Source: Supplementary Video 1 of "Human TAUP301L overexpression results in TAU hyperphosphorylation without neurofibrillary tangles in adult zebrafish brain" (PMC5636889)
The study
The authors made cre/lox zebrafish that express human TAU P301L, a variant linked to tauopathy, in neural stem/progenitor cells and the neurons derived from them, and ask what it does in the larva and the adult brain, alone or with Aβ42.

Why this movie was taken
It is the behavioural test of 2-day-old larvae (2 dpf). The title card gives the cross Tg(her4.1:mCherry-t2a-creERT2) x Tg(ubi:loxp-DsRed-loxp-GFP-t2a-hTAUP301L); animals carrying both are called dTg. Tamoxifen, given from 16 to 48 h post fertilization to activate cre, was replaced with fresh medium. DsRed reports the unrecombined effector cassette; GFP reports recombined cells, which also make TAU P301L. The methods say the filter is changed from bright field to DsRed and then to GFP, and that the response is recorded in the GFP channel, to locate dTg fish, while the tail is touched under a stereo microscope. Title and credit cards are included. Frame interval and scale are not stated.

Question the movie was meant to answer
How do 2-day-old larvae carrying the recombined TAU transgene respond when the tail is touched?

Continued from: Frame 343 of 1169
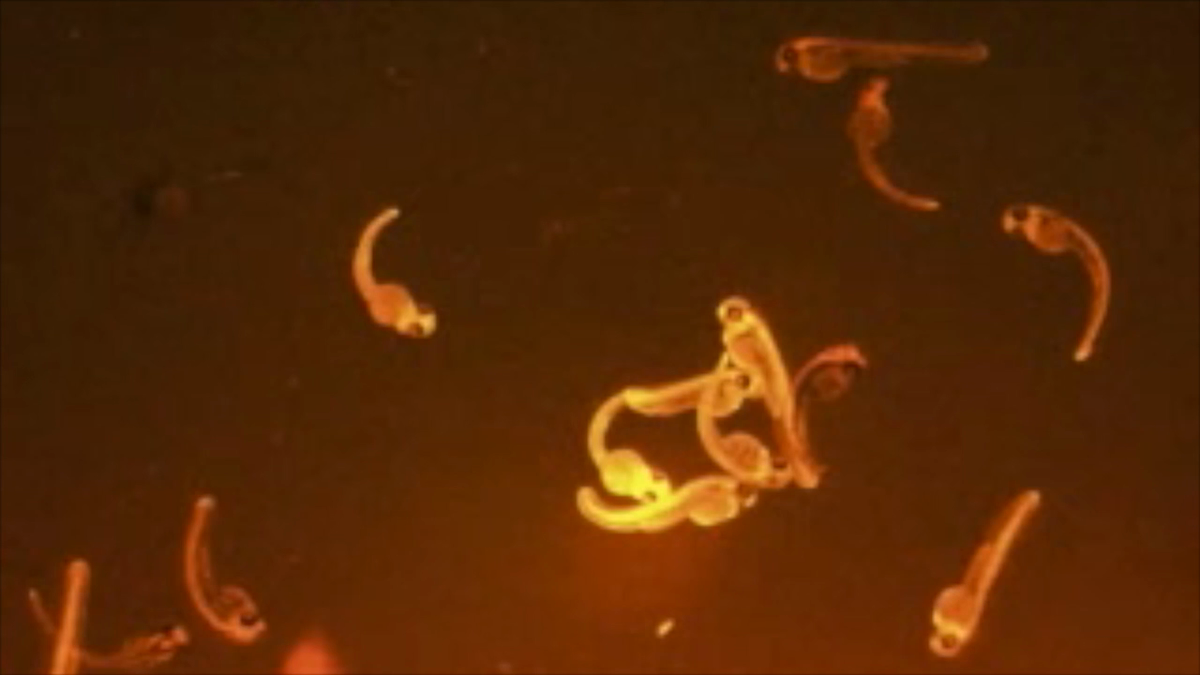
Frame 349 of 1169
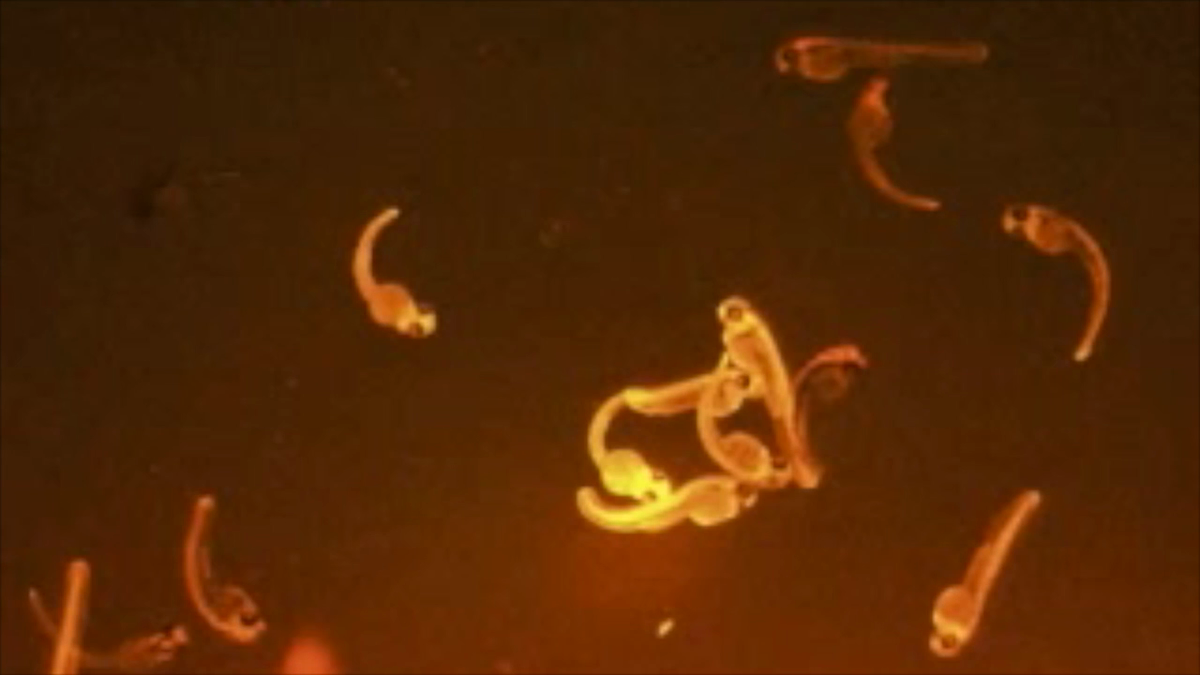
The larvae stay at rest: heads, yolks, tails and contacts within the group all hold their places, so the escape circuit is still unstimulated and this adds only a moment of baseline.

The dim larva in the group remains a candidate driver-only animal because of where its signal lies: the head and back, with the yolk nearly dark. her4.1 is active in the brain and spinal cord, so mCherry from the driver would be expected there. Its slightly different hue adds little, since DsRed-carrying siblings of similar brightness overlap with it in camera colour, although mCherry does emit further to the red than DsRed. The straight larva lying beyond the group also looks slightly tinted along the top of its head, but the tint appears abruptly as the whole picture is refreshed, so it is more likely video colour than a new signal. Even a confirmed driver would not prove recombination, so GFP is still needed.

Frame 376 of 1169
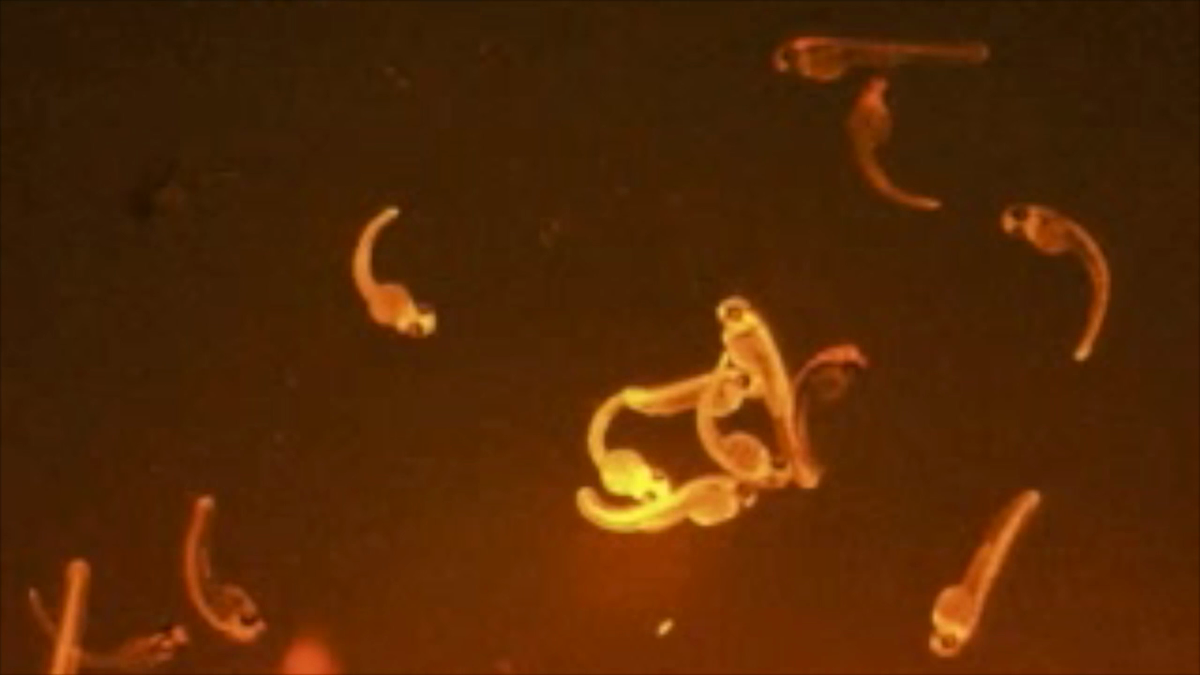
The larvae stay at rest, with no twitch, swim or change in body curve, and the animals in the group keep their contacts. The escape circuit remains unstimulated, so this extends the baseline without testing TAU.

The straight larva and the curved one beside it stay brighter at the head than along the trunk, a head bias that would fit mCherry from the her4.1 driver in brain progenitors added to ubiquitous DsRed. That would make both possible double carriers. The evidence is weak: the head is also the thickest tissue apart from the yolk, the light is uneven, and the faint tint on the straight larva's head simply carries over from the preceding picture refresh, so its persistence does not rule out video colour. Only GFP can show that cre has acted.

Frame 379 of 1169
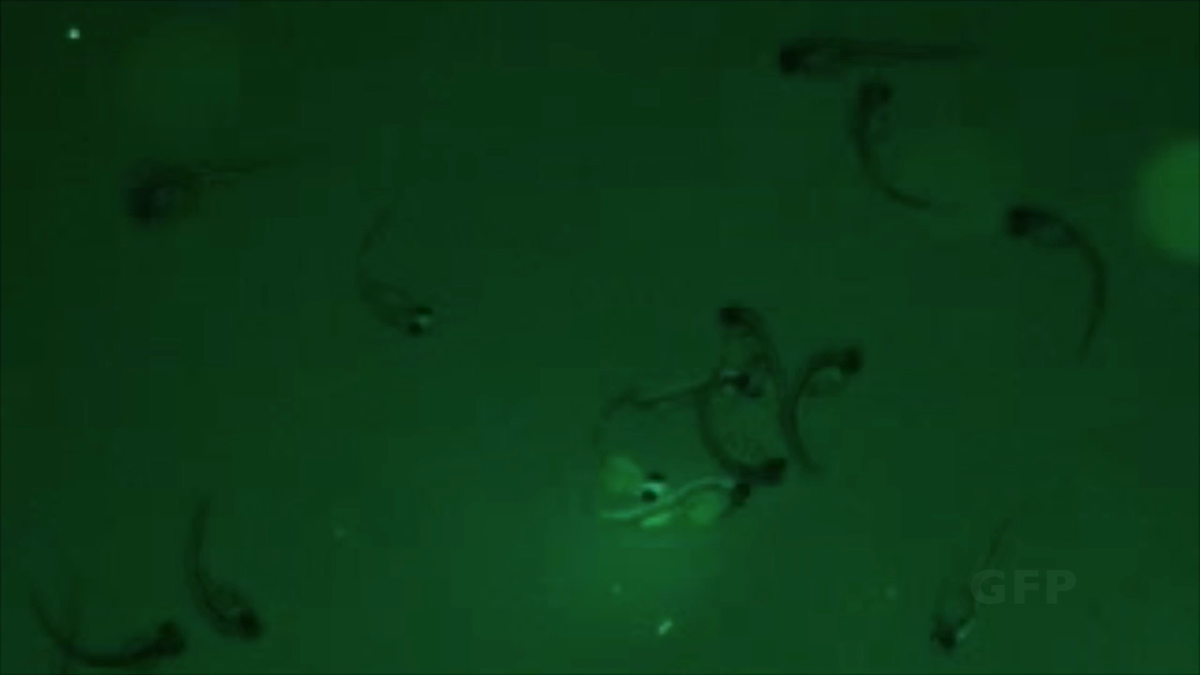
Cre has recombined the effector in part of the nervous system of at least two larvae: in the brightly lit part of the group, one has GFP in a narrow line along its back, where the spinal cord lies, and its overlapping neighbour has GFP between the eyes, over the brain. This is where her4.1-active progenitors and their progeny lie, so these are the likely dTg animals, making TAU P301L there. Whole-body DsRed does not reappear in this channel, arguing against bleed-through. The rounder yolk glow is probably autofluorescence.

The isolated larva beside the group has a small bright patch at its head, and one or two others have fainter ones, but uneven light and the incoming fade leave these uncertain.

The driver-only candidate is dark, as expected without an effector. The straight and curved larvae with the head-biased signal also lack visible GFP, weakening the idea that they are double carriers unless recombination is sparse. Postures are unchanged, and no touch has been given.

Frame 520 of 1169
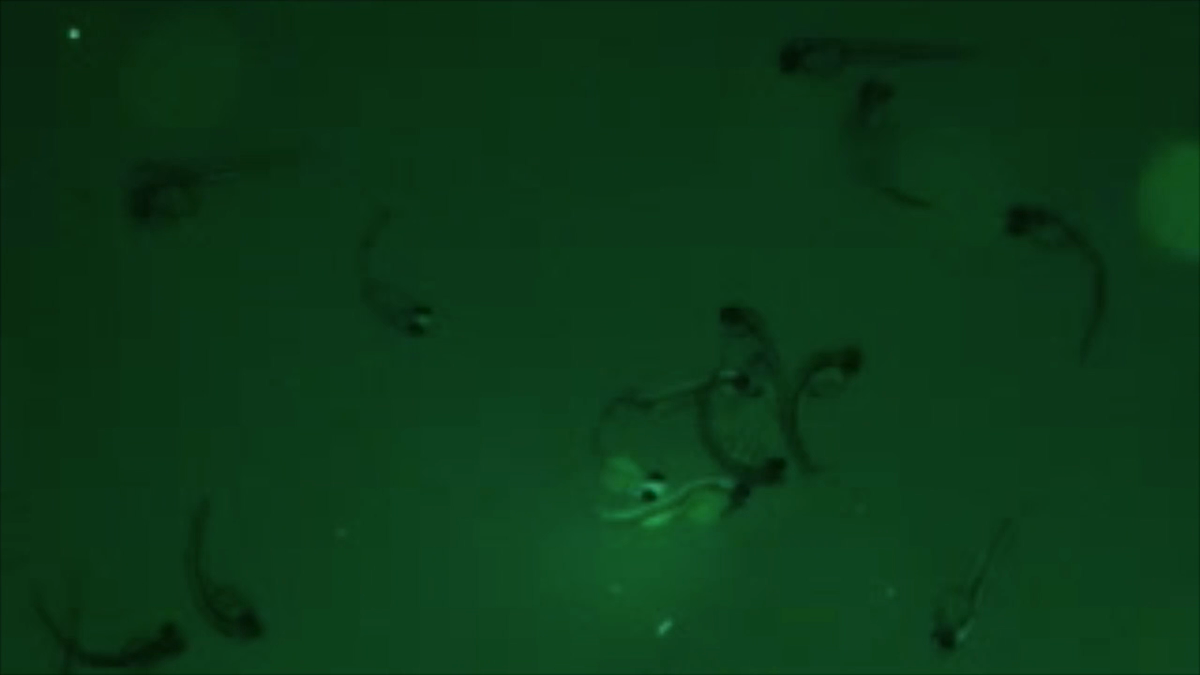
The recombined larvae keep GFP in the same places throughout this interval: the narrow line along the back of one grouped animal and the patch between its neighbour's eyes. The isolated larva's head patch also persists after the fade-in, so it is probably real and marks a third likely dTg animal. With the caption gone, the larva lying apart beyond the group shows a thin line along its back behind the head, and another grouped animal has a fainter trunk line. Both are possible carriers with sparser or dimmer recombination.

A steady signal is expected, since new GFP takes far longer to accumulate and mature. At this resolution the lines could be radial glia, neurons or both, so GFP does not show which touch-circuit cells make TAU.

GFP-positive and GFP-dark larvae alike hold their postures and contacts. No touch has been given, so this shared stillness is only baseline.

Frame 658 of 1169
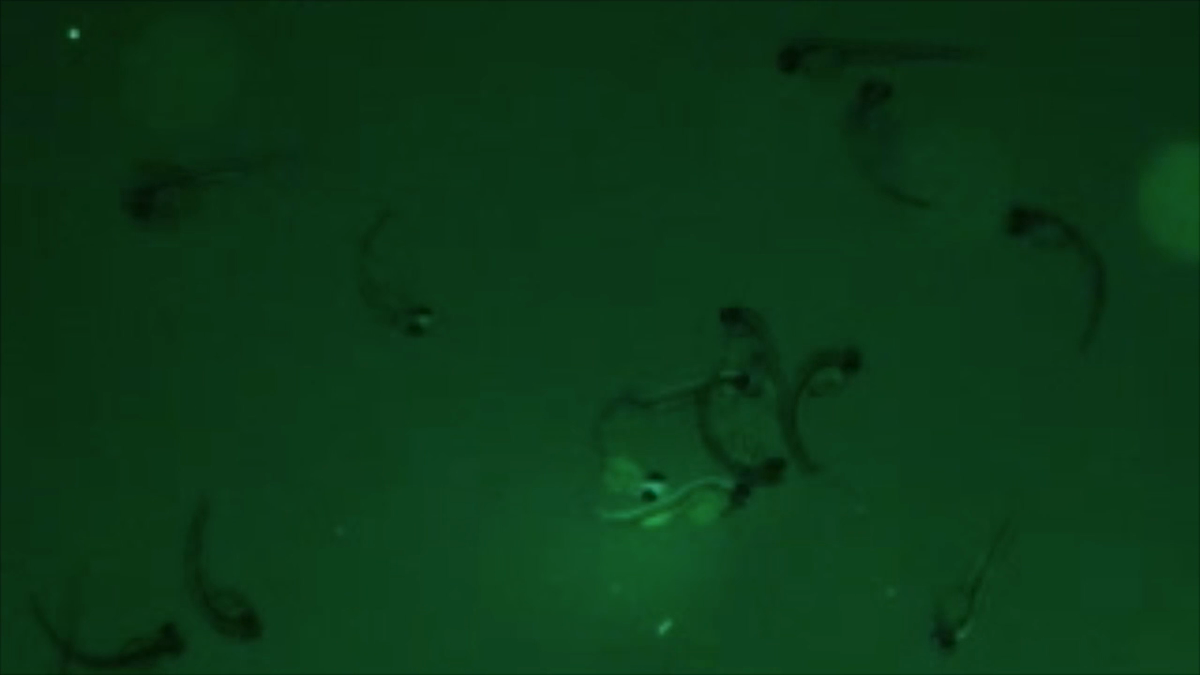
The larva lying apart beyond the group is now better supported as dTg. The authors' caption marks it, along with the GFP-bright pair or one of that pair, as DsRed+/GFP+, and its thin line along the back remains. I had called it only a possible carrier. The isolated larva with the head patch is not marked, but its patch persists, so it stays a candidate. The double label fits mosaic animals: recombined cells in the nervous system make GFP and TAU P301L, while most other tissues keep the intact DsRed cassette. Any touch defect would therefore more likely start in neural cells than in muscle.

The picture under the caption is a held still, so the stillness through most of this interval is not behaviour. When live footage resumes, every larva has the same place and bend as before and GFP is where it was, so the escape circuit is still untested. The unmarked, GFP-dark siblings in the same dish offer a comparison, although a dark larva could still carry recombination too sparse to see.

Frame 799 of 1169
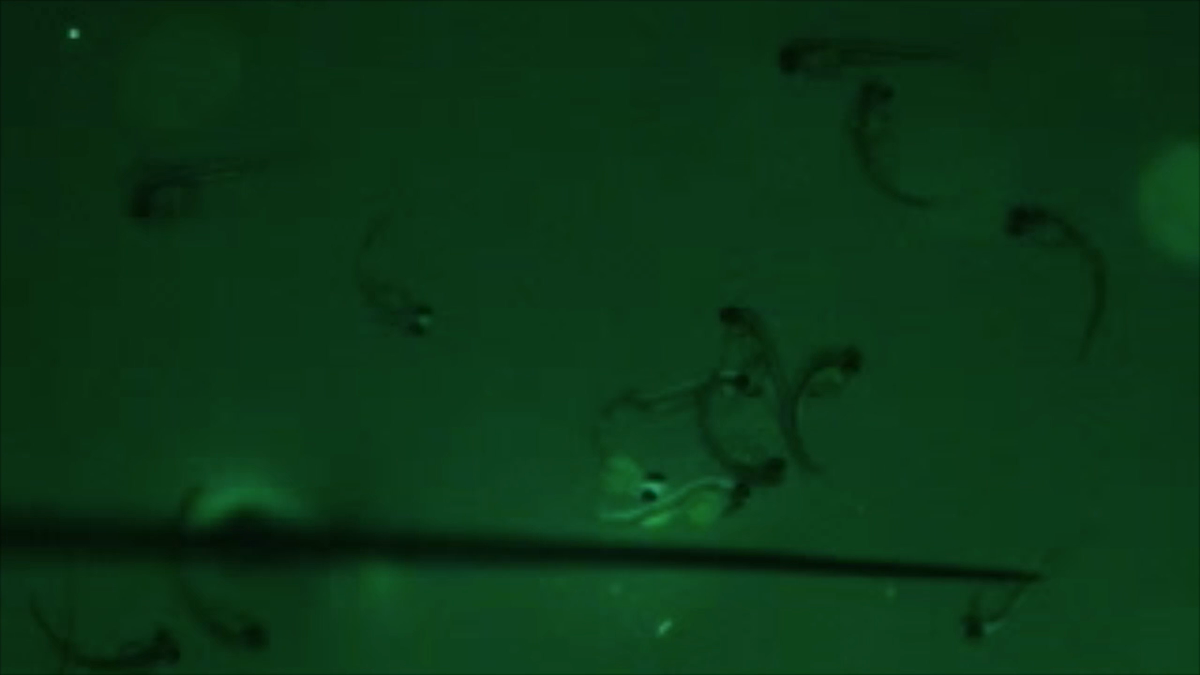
The escape circuit is tested for the first time, in the marked dTg larva lying apart beyond the group, and it probably fires: the animal swims slowly round a tight loop. The probe passes over its trunk and moves to its tail side; in the next picture the larva is blurred and out of its place. Over the following pictures its head leads and its body trails around a curve, and this continues while the probe has been withdrawn. The head travels roughly 1.3 body lengths in all but is never much more than half a body length from its start, and the larva ends close to it, with the probe tip back at its tail.

A moving head-first path without the probe favours trunk contractions over pushing, although water stirred by the probe could add to it. Sensory drive, spinal output and muscle therefore probably work in this animal, which carries its GFP line throughout. The swim is short and turns back on itself; one 48 hpf assay counts a larva as responding only if it swims at least three body lengths (PMC5855975). A weak or one-sided output from TAU-expressing circuits could cause that, but so could a glancing touch or the larva's posture. New pictures come only about every eighth frame, so the first bend is missed. The untouched siblings stay put, so TAU has no comparison yet.

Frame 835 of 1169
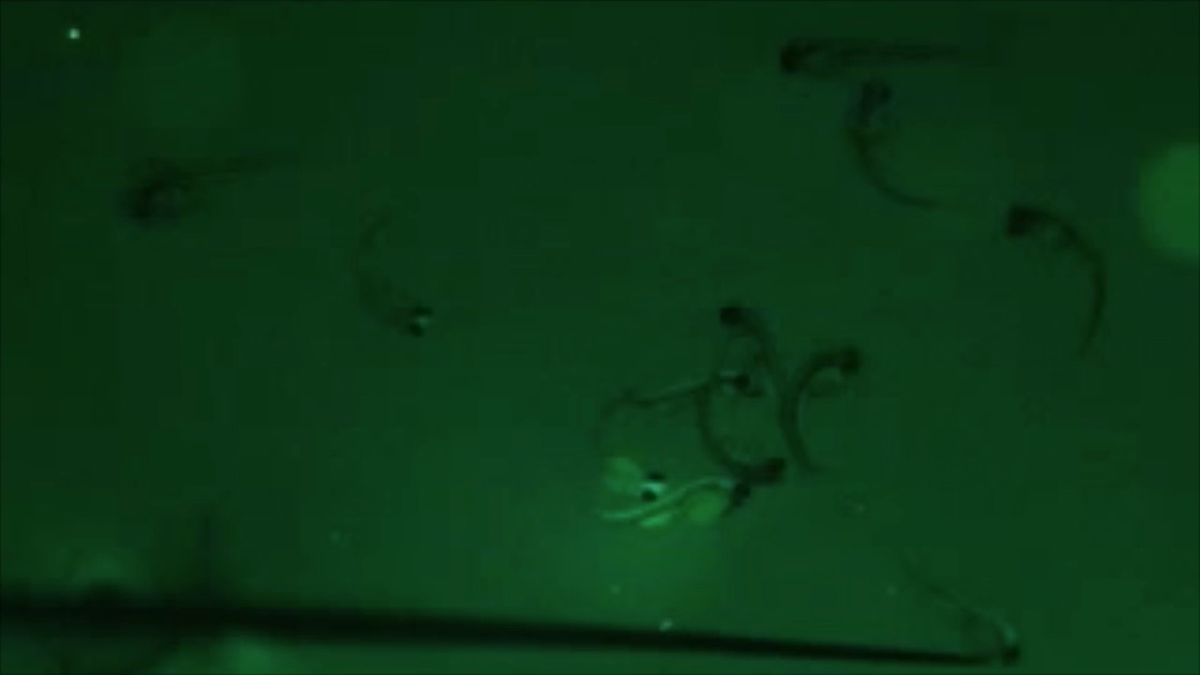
The marked dTg larva reorients under renewed probing but makes no second bout of swimming. The tip follows it closely from its tail. The animal becomes compact, and its tail then lies on the other side of its head. By the end it has unrolled to a longer shape, with its head moved only about a quarter of a body length and the tip beside the head.

A weak trunk contraction could have turned it, since this larva probably swam moments earlier. The turn happens while the probe pushes through the same spot, however, so passive rotation is at least as likely. If the tip really touches the head, it would also recruit trigeminal neurons, which can trigger escapes through the hindbrain. The lack of darting need not mean a defect: the larva has just been touched and has moved, and repeated touch quickly habituates this response in zebrafish larvae (PMC6449028).

GFP persists behind the head. The visible siblings stay still and untouched, so a TAU effect still lacks a control.

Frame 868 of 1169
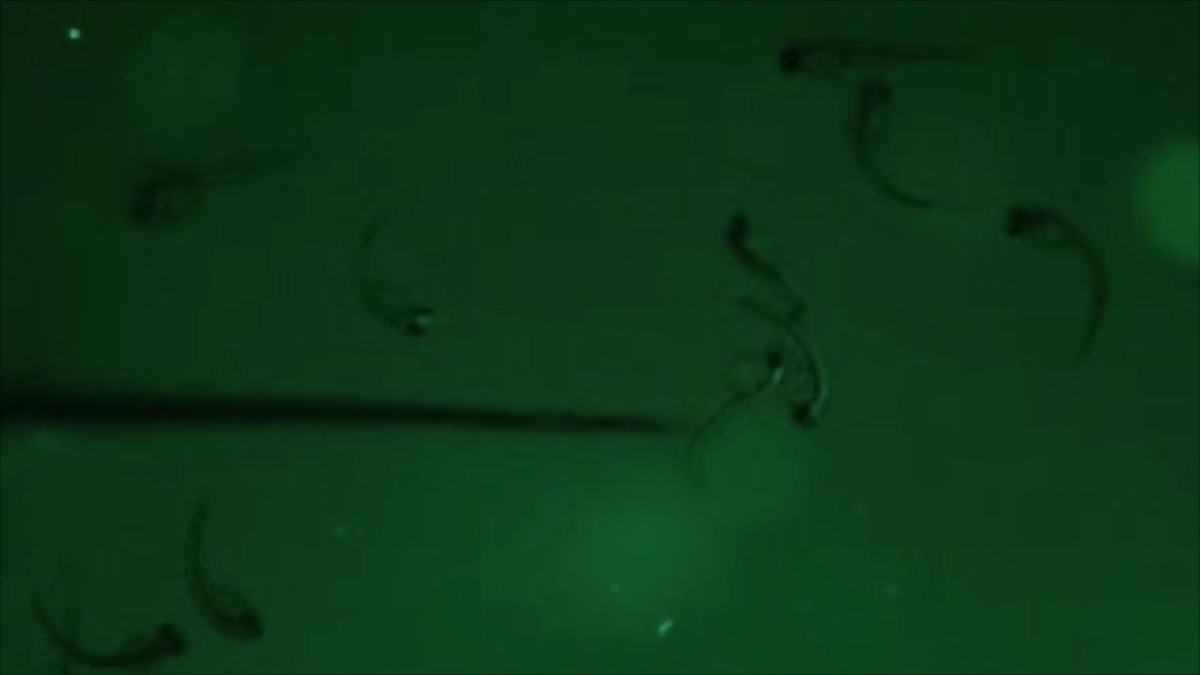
The escape circuit of a larva with GFP along its back is probably about to be tested: the probe tip now lies close to its tail, but contact is not clear and the animal keeps its posture once the view returns. The first marked dTg larva showed no further visible movement before the fade, and after the break it is no longer where it was, so its short looping swim remains the last clear result for it.

The group has changed across this break. Six larvae lay together before; three remain clustered, two with GFP lines along the back or behind the head and one GFP-dark, and the GFP-bright pair has left its former place. The isolated larva with the head patch and the more distant siblings hold their earlier positions, so this is the same dish with local disturbance. Some grouped larvae may have escaped or been pushed by the probe, but that was not shown, so the rearrangement is no evidence of motor ability. Identities are uncertain too: the target could be the earlier faint-lined animal, one of the bright pair now away from the brightest light, or another displaced larva.

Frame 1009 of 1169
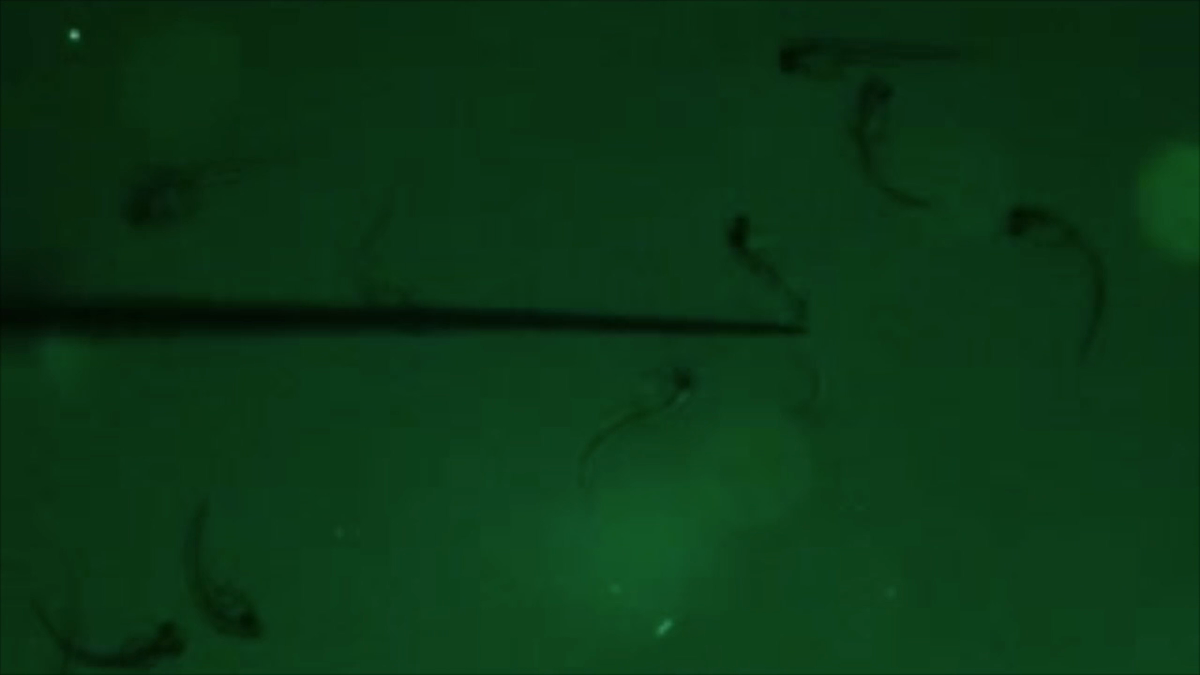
The escape circuit of the GFP-positive target larva now fires. While the probe rests at its tail it holds its posture, then it abruptly leaves its place and stays away or blurred for about six successive pictures. In two of them it is a fan-shaped, glowing blur about a body length from where it lay, in others only a smear or nothing, and it then rests roughly half a body length from its start, facing much the same way. The probe has by then moved on to the neighbour, so this is a bout of swimming driven by trunk contractions, with the fan probably several tail positions in one exposure. Sensory drive, spinal output and muscle work in this animal despite some recombined cells. Sparse mosaicism, or TAU needing longer to harm neurons, could explain that.

The probe then reaches the second GFP-lined larva. It stays curved and still while the tip lies beside its yolk, and at first when the tip moves to its trunk and tail. Its outline then fades abruptly to a faint remnant, probably because it has just started moving; its response remains unsettled. Untouched siblings stay still.

